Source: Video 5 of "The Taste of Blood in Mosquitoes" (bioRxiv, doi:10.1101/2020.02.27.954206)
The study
The authors use calcium imaging, behaviour and genetics in Aedes aegypti to study how the female's stylet, the needle-like blood-feeding tube, senses a meal.

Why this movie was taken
It compares sheep blood with a defined mixture, Mix+ATP (4.5 mM glucose, 25 mM NaHCO3, 115 mM NaCl, 1 mM ATP). A stylet detached from an adult Brp>dTomato-T2A-GCaMP6s female is imaged by wide-field microscopy. All stylet neurons express GCaMP6s, brighter when calcium rises; intensity is shown in pseudocolour (arbitrary units, bar at upper right). The stylet lies horizontally, tip to the right. A microfluidic device (BioPen) delivers stimuli at the tip; the methods give 20 s on and 60 s recovery. Stimuli contain fluorescein (0.0002% in blood, 0.00002% in Mix+ATP) to mark the delivery zone, so glow there can be dye rather than calcium. Acquisition was about 2 frames per s; playback is 5x speed, after a title card. Scale bar 25 µm. The stimulus order is not stated in the text.

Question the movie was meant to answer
How do individual stylet neurons respond to blood and to Mix+ATP, and how do the two responses compare?

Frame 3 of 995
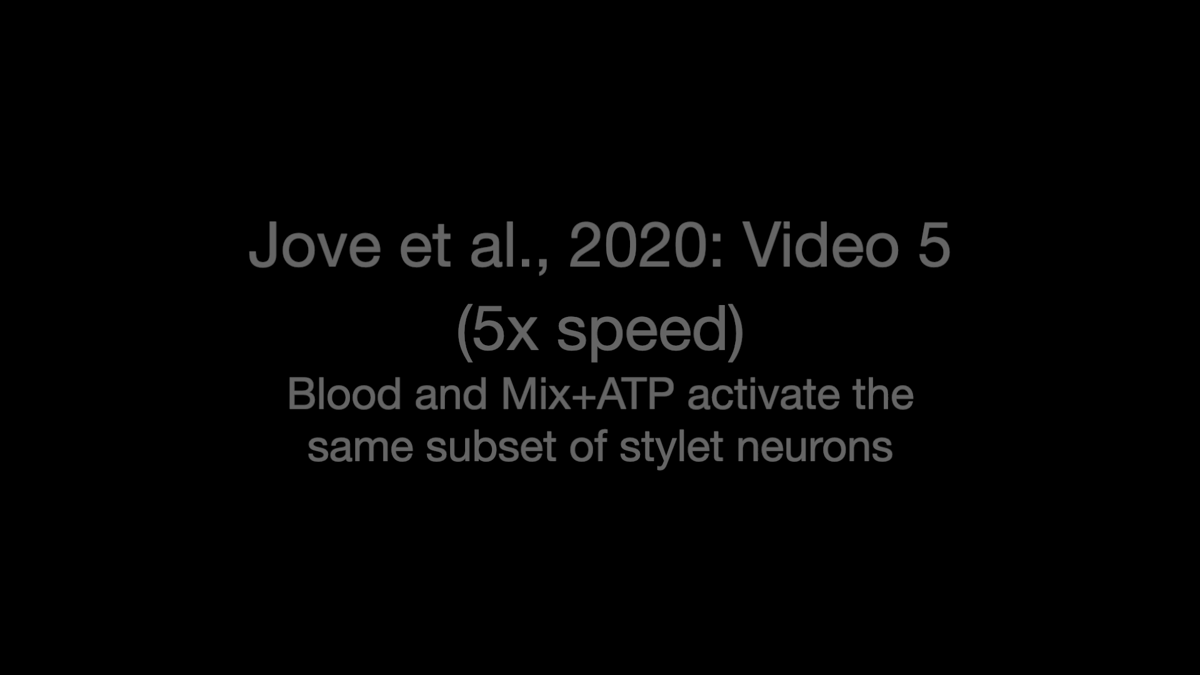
The female *Aedes aegypti* stylet is both a feeding tube and a taste organ: it pierces skin, and its sensory neurons sample fluid at the tip before and during ingestion. In insect taste organs generally, each neuron sends a dendrite into a cuticular sensillum, where receptors contact the fluid, and an axon to the brain. Receptor activation depolarises the cell and lets calcium in, which GCaMP6s reports as a slow rise in brightness. Because this stylet is detached, the neurons have lost their central targets, so any response must arise in the periphery.

Blood is a mixture, and the experiment asks which neurons detect it and whether glucose, bicarbonate, salt and ATP are enough to reproduce the response. ATP is a known feeding stimulant, probably read as a sign of blood cells. If Mix+ATP excites the same individual cells as blood, these four ingredients would account for much of which cells blood recruits, though not necessarily for response strength or timing.

No tissue is visible yet: the frame is a title card, so resting calcium cannot be judged. Its statement that both stimuli activate "the same subset" is the authors' conclusion, to be tested cell by cell against the coming frames.

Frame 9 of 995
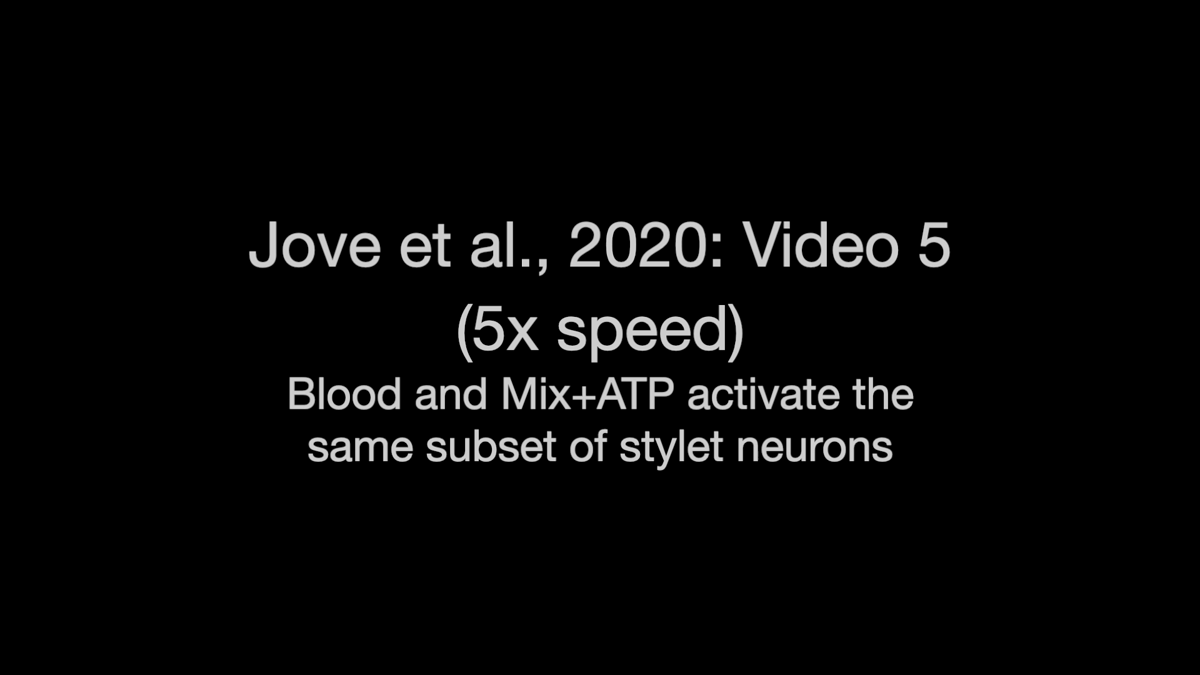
The stylet neurons are still out of view, so this interval says nothing about their calcium: only the title card has brightened, and that is a fade-in of text, not a GCaMP6s signal. Neither resting activity nor any response to blood or Mix+ATP can be judged yet.

The "5x speed" label does matter for reading the cells later, because a 20 s stimulus should pass in about 4 s of playback and a 60 s recovery in about 12 s. Calcium rises that look abrupt may therefore have built up over several seconds. In other neurons, GCaMP6s itself takes a second or more to decay after calcium falls, so a lingering glow would not by itself prove continued firing.

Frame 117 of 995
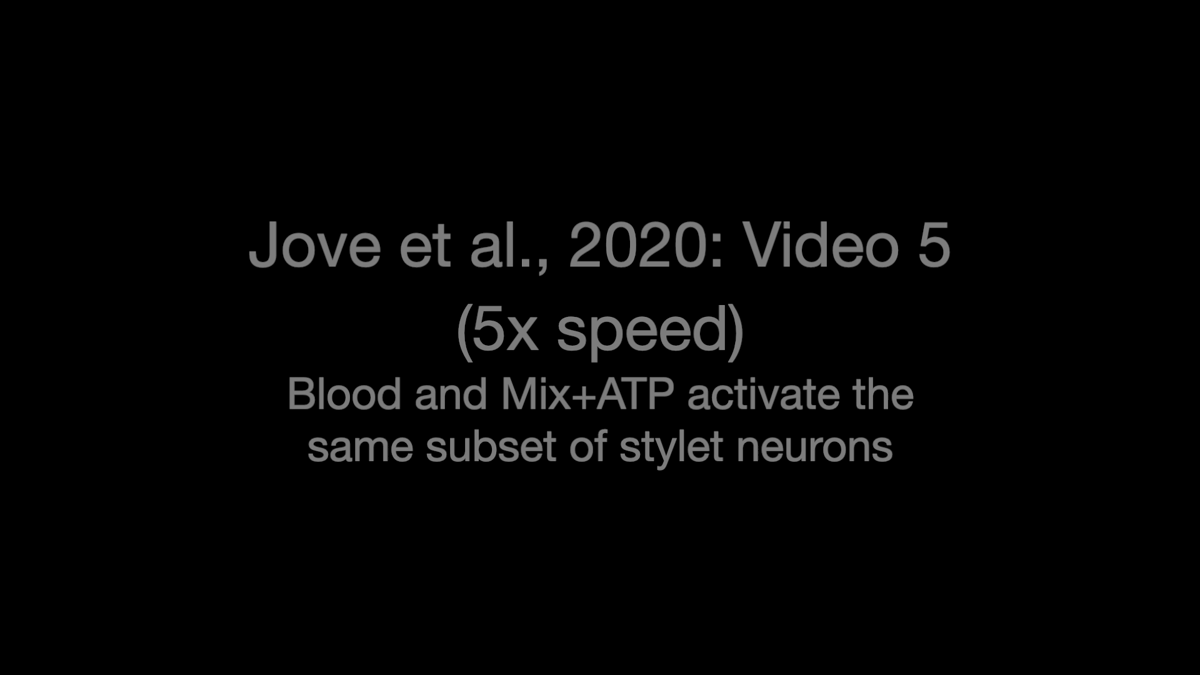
The stylet neurons still have not appeared, so nothing has been learned about their calcium: the title card is only fading out, and its dimming is not a fall in GCaMP6s signal. Resting activity and any response to blood or Mix+ATP remain unknown.

Once the cells come into view, the unstimulated stretch will matter most. GCaMP6s brightness depends on how much sensor a neuron makes as well as on its calcium, so a cell that is bright at rest need not be active, and a dim one may still respond strongly. Each neuron therefore has to be compared with its own baseline. A calcium response should be confined to particular cell bodies, whereas fluorescein should spread through the fluid around the tip, outside the cells as well.

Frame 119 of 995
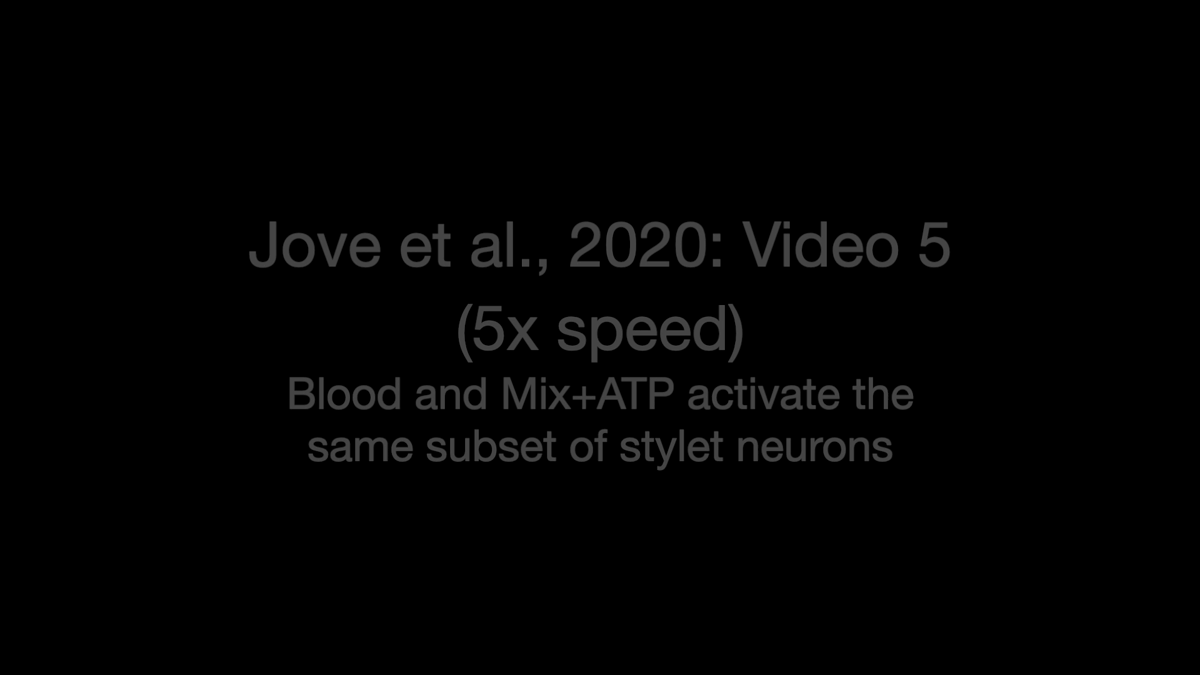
The stylet neurons are still not in view, so this interval adds nothing about their resting calcium or their response to blood or Mix+ATP; the title card is simply continuing its fade-out.

When the cells do appear, the order of the two stimuli will affect how their responses can be compared. In many sensory neurons, a strong first stimulus leaves the cell adapted, so a weaker second response could reflect incomplete recovery rather than a poorer stimulus. The 60 s recovery is presumably meant to limit this, and a return of each neuron to its own baseline before the second delivery would support a fair comparison, although receptors can stay desensitised after calcium has recovered. Cells that stay dim through both stimuli would be just as informative, because they would show that the response is selective rather than a general effect of fluid reaching the tip.

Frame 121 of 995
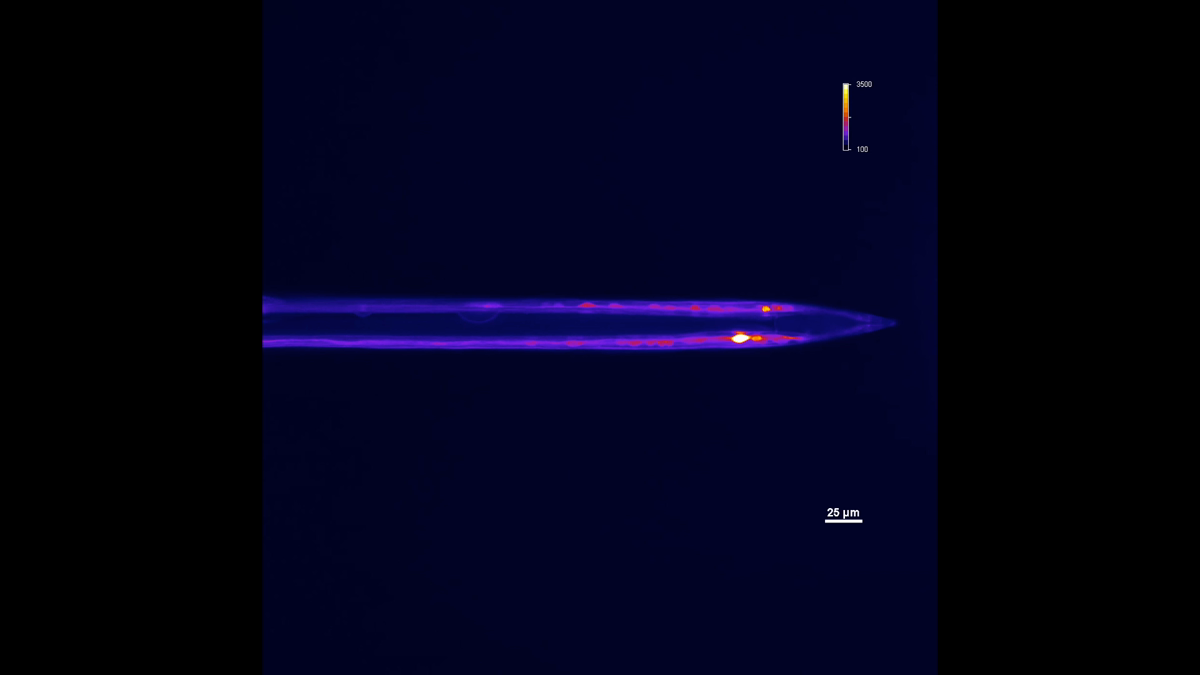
The stylet's neurons are now in view and apparently at rest: the fluid around the tip is dark, with no fluorescein plume and no stimulus label, so this looks like the pre-stimulus baseline. Their sudden appearance is a cut from the title card, not activation.

The cell bodies form a row in each side wall, flanking the darker central channel, presumably the food canal. They begin about 70 µm behind the tip, so fine dendrites probably carry the taste signal back to them; faint strands running away from the tip are probably axon bundles.

Resting GCaMP6s signal is uneven. Most somata are moderate, but one about 100 µm behind the tip is near the top of the scale, with moderately bright neighbours beside it and in the opposite row. It may express more sensor, fire spontaneously, or have been calcium-loaded by detachment; one baseline view cannot tell. Because its display is nearly saturated, a further rise there could be hidden.

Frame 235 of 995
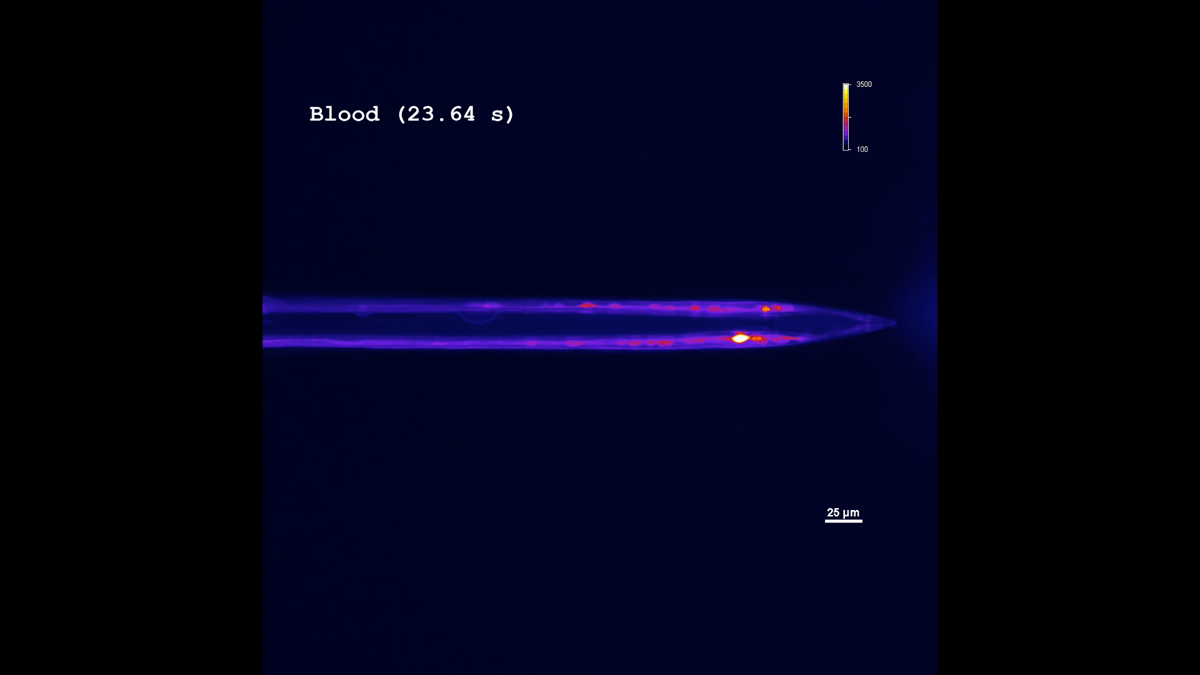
The stylet's neurons stay quiet through the baseline, and blood is only now arriving: at 23.64 s the label appears and a faint fluorescein haze spreads from beyond the tip. That haze lies outside the tissue, so it marks delivery, not calcium. No cell body has brightened yet, which fits a very early moment: blood must still reach the receptor endings, and calcium must then build up in somata at least 70 µm back.

Across this baseline no soma shows an obvious transient. The brightest cell's steady signal makes intermittent bursting less likely than high sensor expression or sustained calcium, though its saturated display could hide fluctuations. Two moderately bright somata, one beside it and one in the opposite row, have dimmed slightly, perhaps through bleaching or slow calcium recovery after detachment. Any rise from here would therefore stand out against a flat or gently falling baseline.

Blood comes first, so adaptation could affect the later Mix+ATP response.

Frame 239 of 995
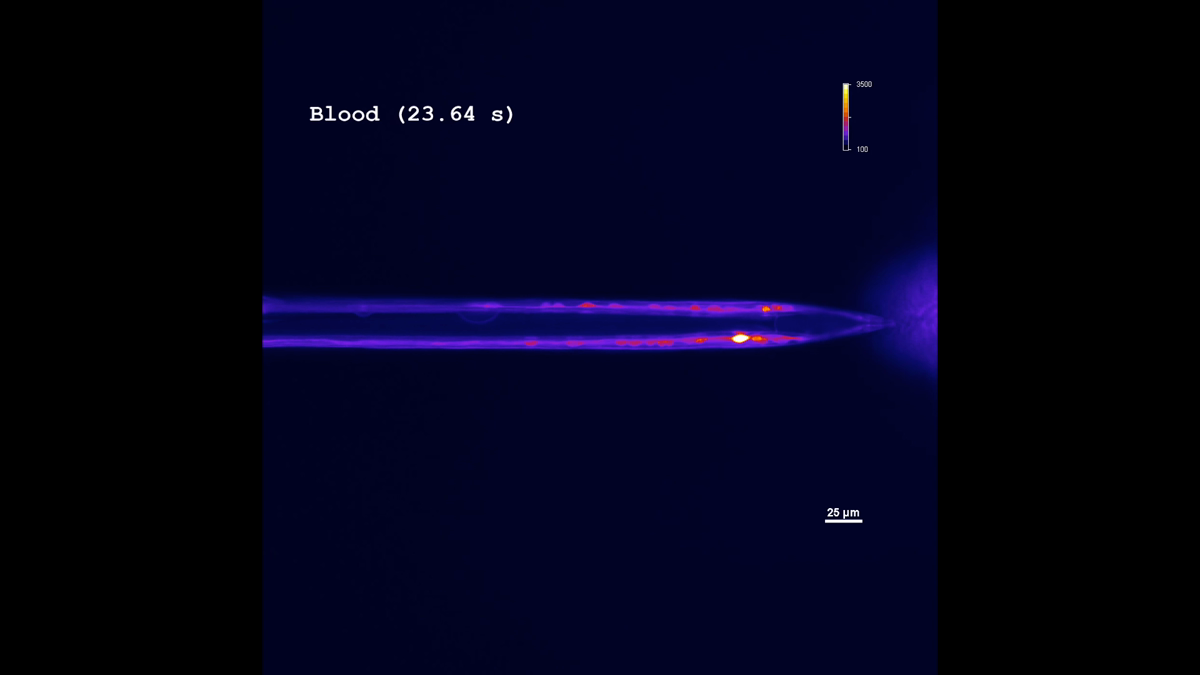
Blood has now reached the stylet tip, and the first neurons are answering. A soma in the same row as the brightest cell, about 25 µm further from the tip, leads: it has risen by about 30%, from near the level of its surroundings to a distinct spot. Two somata much further back in that row, about 185 and 245 µm from the tip, are each up by about a quarter, while the opposite row has barely begun to move. The fluorescein plume has spread over the tip but is confined there, more than 100 µm from the nearest of these somata, so the rise is calcium rather than dye. The bright pair in the opposite row barely changes, which argues against a general effect of fluid or pressure. A receptor current at the tip, carried back along the dendrites and opening voltage-gated calcium channels in the somata, would explain such a fast onset so far away.

The saturated cell cannot be judged.

The label stays at 23.64 s while the plume grows, and about 22 s of baseline ran before it appeared, so it most likely gives the stimulus onset.

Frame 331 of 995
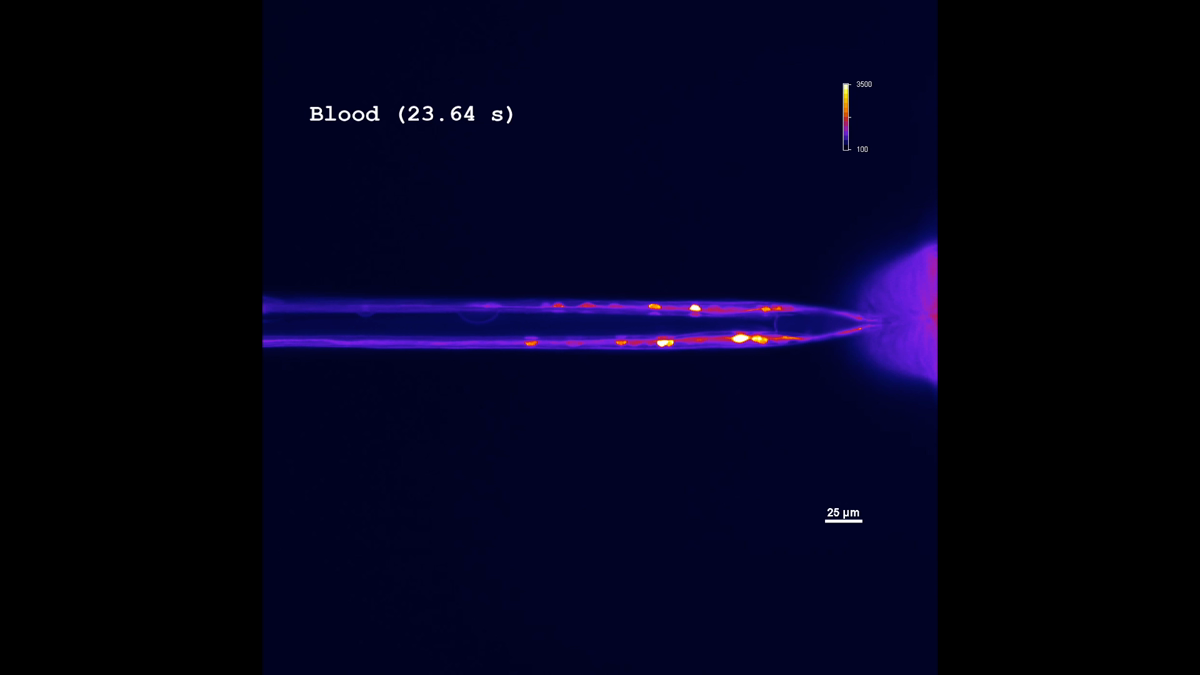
Blood has recruited a distinct subset of stylet neurons. At least six formerly modest somata, about 135 to 250 µm behind the tip, brighten strongly across both rows, and the cell just ahead of the saturated one also rises. Most interspersed neighbours change little and the opposite pair close to the tip rises by at most a fifth, so selectivity probably reflects different receptors rather than access to fluid. The plume remains at the tip, so dye cannot explain the distant somata.

These cells peak within about 3-10 s, but they do not all hold while blood keeps flowing. The brightest responder of each row stays near the top of the scale, where clipping could hide a decline. The soma about 185 µm back loses nearly half of its rise, and the furthest one about a quarter. The first responder sags most clearly: it reaches about 70% above rest within 5 s, then gives up more than half of that. Some neurons could therefore keep reporting that the stylet is in blood, while others adapt and weight the first contact.

Strands running from the somata toward the tip also brighten, more slowly than the somata, consistent with calcium in responding dendrites, though near the plume dye could contribute.

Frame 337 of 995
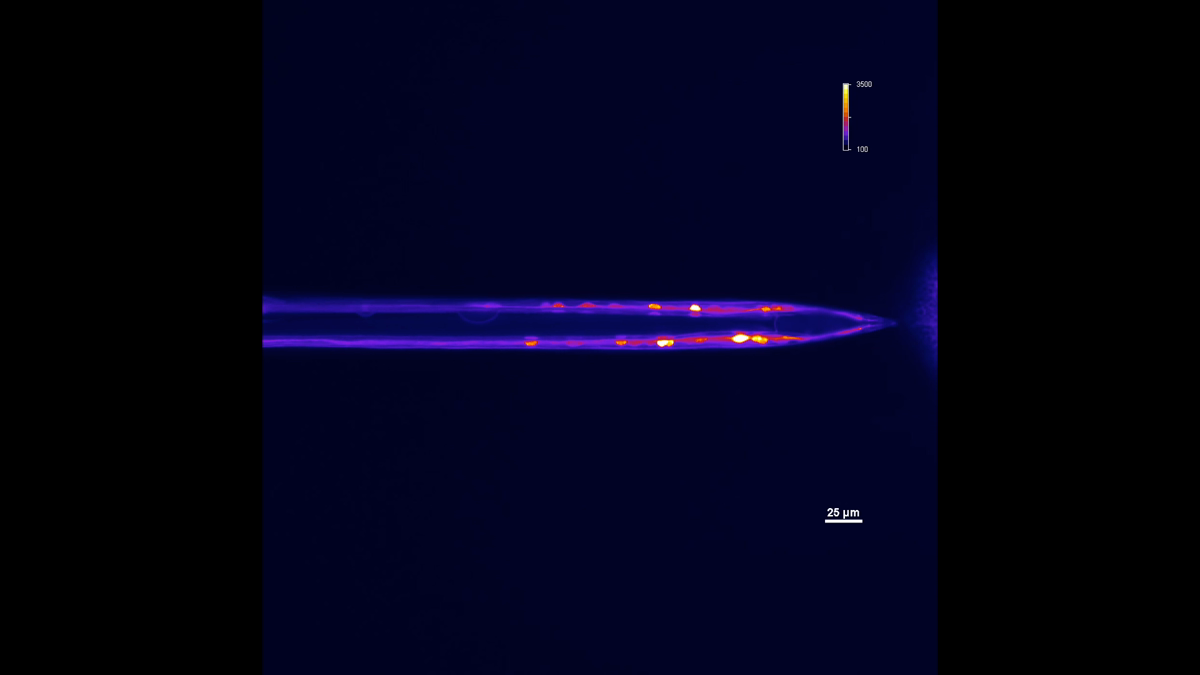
Blood delivery is ending, but the stylet neurons have not yet switched off. The label disappears, the fluorescein front starts to retreat, then it abruptly collapses to a faint haze clear of the tip. The responding somata in both rows stay nearly as bright as before. Only a second or so has passed, so this persistence probably reflects slow calcium extrusion and GCaMP6s decay, perhaps with blood lingering at the receptors. It does not show continued firing.

The strands near the tip keep about two thirds of their extra signal without surrounding dye, so most of it is GCaMP6s rather than fluorescein, supporting their reading as dendrites.

The soma about 25 µm behind the saturated cell, which had been sagging during blood, reverses and rises by about 9% as the plume withdraws. No other responder does this clearly, so a focus shift is unlikely. It may sense the change in flow, or be released from something in blood that was holding it down; the movie cannot tell which.

The label was up for about 20 s, the planned delivery time, so 23.64 s is the onset of the stimulus rather than its duration.

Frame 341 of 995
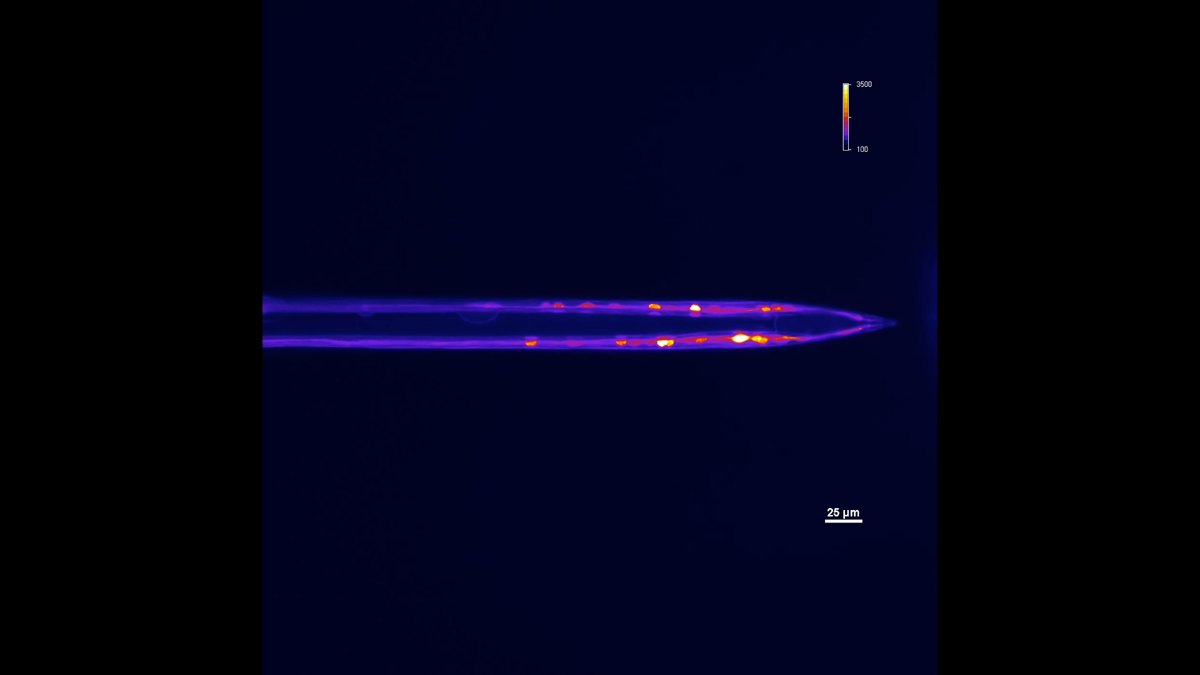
Most blood-activated neurons remain calcium-loaded as the last visible dye washes out. Beyond the tip, the fluorescein haze shrinks to a trace, yet the strong responders in both rows stay close to their stimulated brightness. Two cells depart from this in opposite directions. The cell just ahead of the saturated soma is the first to recover, already losing about a sixth of its excess, so it either closes its calcium entry or clears calcium faster than the rest. The first responder instead continues its rebound, climbing another 5% although blood has gone.

At 5x playback this interval covers only about a second, so the lag elsewhere is expected: pumps and exchangers must clear calcium from each soma, and GCaMP6s must then release it. Blood components could also persist at the receptor endings inside the sensilla after the surrounding fluid clears, keeping the receptors active. This view cannot separate those causes; persistence well beyond the sensor's decay time would favour continued calcium entry.

The strands toward the tip also largely hold their signal while the nearby dye fades, further supporting a GCaMP6s origin.

